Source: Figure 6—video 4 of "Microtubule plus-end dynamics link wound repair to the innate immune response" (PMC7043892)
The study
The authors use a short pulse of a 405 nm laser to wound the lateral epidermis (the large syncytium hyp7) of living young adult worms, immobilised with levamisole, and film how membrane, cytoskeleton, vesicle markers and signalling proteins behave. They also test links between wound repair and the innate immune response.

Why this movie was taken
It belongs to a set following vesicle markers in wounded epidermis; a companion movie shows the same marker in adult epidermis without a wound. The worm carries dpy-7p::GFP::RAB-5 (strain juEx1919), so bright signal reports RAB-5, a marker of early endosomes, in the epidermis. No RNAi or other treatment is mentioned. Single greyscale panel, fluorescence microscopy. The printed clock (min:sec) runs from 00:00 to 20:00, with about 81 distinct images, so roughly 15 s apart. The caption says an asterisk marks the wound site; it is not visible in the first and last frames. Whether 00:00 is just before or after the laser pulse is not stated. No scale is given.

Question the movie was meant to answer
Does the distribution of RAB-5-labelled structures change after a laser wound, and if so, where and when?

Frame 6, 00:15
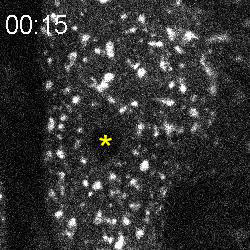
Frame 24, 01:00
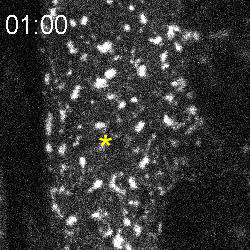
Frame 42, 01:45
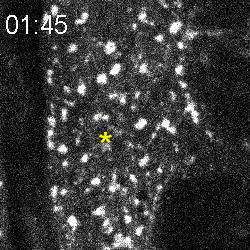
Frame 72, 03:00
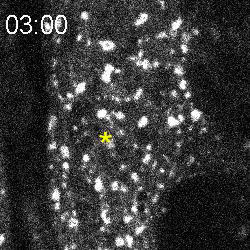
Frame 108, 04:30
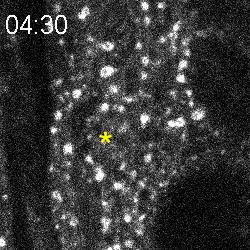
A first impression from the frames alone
Two-phase RAB-5 behaviour: loss and partial return, a second sparse phase, then late accumulation. Seen: RAB-5 puncta are gone around the mark at 00:15. Signal returns on one side by 03:00, the patch is again without bright endosomes at 05:00, and only after about 07:30 does signal rise above the rest of the epidermis, reaching a crowd by 10:00-10:45. Recovery to normal density and accumulation above it therefore look like separate events. Known: calcium enters within seconds of wounding in this epidermis, so this is a slow response. Inference: an intermediate step, such as exocytic patching, actin ring assembly or microtubule arrival, may have to come before early endosomes gather. The 05:00 focus jump makes the second sparse phase less certain than the late rise.

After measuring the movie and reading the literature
Early endosomes vanish, then crowd a worm wound
In one filmed wound in worm skin, RAB-5-labelled early endosomes disappear and then gather in excess after about 7–10 minutes, as the paper reports; an apparent second disappearance at 5 minutes starts in the same step as a jump in focal plane and cannot be called real or false from this movie.

First, what cannot be tested: this is one wound, one displayed plane per time, and no other wounded RAB-5 movie. Whether endosomes really leave the wound twice needs full stacks in several worms. The bleach control and any two-colour test of an intermediate step are also missing.

The main course is clear in 1 of 1 wounds. A 405 nm pulse empties a small patch of epidermis of RAB-5 signal: its ratio to distant epidermis falls from 0.85 to about zero at 00:15 and recovers to 0.71 by 01:00. It stays above 1 from 06:45 and reaches 1.47 at 10 min and 1.9 at 14–15 min. It remains above the 97.5th percentile of unwounded control discs from 08:45. Bleach recovery alone would not overshoot twofold.

The distinctive claim is a second loss at 05:00. The patch is sparse then: 2–3 puncta in the disc through 06:15, none within 22 px at first, and fewer than in any control disc of that window. But the drop occurs in the same 15 s step as an image-wide plane jump, when background falls and distant epidermis brightens. Three of six such jumps lower the wound ratio more than any ordinary later step. The Methods describe stacks and a macro for Z-drift.

Three measurements count against a focus-only account. Distant puncta persist across the 05:00 jump as well as in ordinary steps (73% against a median of 70%), while 0 of 3 centre puncta do. Early frames with the most similar plane proxies still show 2–4 centre puncta. Centre puncta were already falling from 03:30. I therefore prefer a gap exposed by the plane reset only at about 55%, and give a real second clearance about 30–35%. In a different worm EB1 and actin close on wounds at about this time, but that shows timing, not cause.

RAB-11 shows loss and late excess in its one wounded movie, without a clean second dip. Unwounded RAB-5 shows neither gap nor crowd, though for only 2 min.

The source paper already holds the firm part. Figure 7A appears to show this wound with gap, partial return and late crowd. The text gives 10–15 min, and the onset plot puts RAB-5 last, after EB1 and actin. So the proposed order is the authors' own; order is not dependence, and that dependence is untested for RAB-5 in what I read. Mammalian work describes early endosomes fusing out within seconds and later endocytosis. What remains new is only the uncertain dip at five minutes.

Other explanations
1. Real second clearance of endosomes at about 04–06 min, for instance by an EB1/actin mesh. For: the contrary measurements above; in another worm EB1 and actin converge on two wounds at about 03:15–05:30. Against: starts in the step of the plane jump; about 3 centre puncta lost; one wound; no two-colour RAB-5 movie. About 35%.
2. Chance movement of a few endosomes. For: small counts. Against: below all control discs in that window. About 10%.
3. Bleaching and diffusion recovery alone. Likely contributes to the first loss; cannot give a twofold overshoot. Below 3% for the late rise. A bleached unwounded patch was not filmed.
4. Late excess is tissue bunching or autofluorescence. Against: discrete and ring-shaped endosomes; SNX-1, RME-8 and RAB-7 do not accumulate at 20 min in the paper. About 5%.
5. Rapid exocytosis of early endosomes explains the first loss, as in mammalian cells. Not separable from bleaching here; about 15% as a contributor.

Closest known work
PMC7043892 (source, opened in passages): nearest; same wound, late RAB-5 recruitment and its order after EB1/actin. Left as new: only the uncertain sparse patch at 05:00–06:15.
PMC13762749 (opened, passages): C. elegans epidermis; EEA-1 early endosomes and RAB-7 recruited to wounds. Same tissue and recruitment; no two-phase time course in passages read.
PMC11672324 (opened, passages): endothelial cells; early endosome exocytosis within seconds, clathrin endocytosis after resealing (30–40 s on). Same early/late logic, different cells and times.
PMC10667805 (opened, passages): Rab5-GFP endosomes vanish rapidly after injury by exocytosis; delayed endocytosis. Same first loss; no second loss described in passages read.
PMC10161044 (search result only): early endosome exocytosis in endothelial repair.

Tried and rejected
XY shift at 05:00: negligible (0 to 0.2 px). Blur at 05:00: sharpness unchanged, 2.87 to 2.84. Threshold: empty centre at three thresholds. Chance sparsity: below all control discs. A pure focus artefact was my first conclusion; a plane-matching and puncta-persistence test went partly against it, so I lowered it. RAB-11: at the late-accumulation centre the ratio is 0.3–0.5 at 02–03 min, above 1 from about 07:15 and about 2 after 16 min, with no clean second dip, but focus and mark position change. My automatic loss-centre search failed there, so I used the mark and the late maximum; the latter is chosen after the fact. The PIP2 movie dims across the whole field at 00:15, so a field-wide effect at that time is possible.

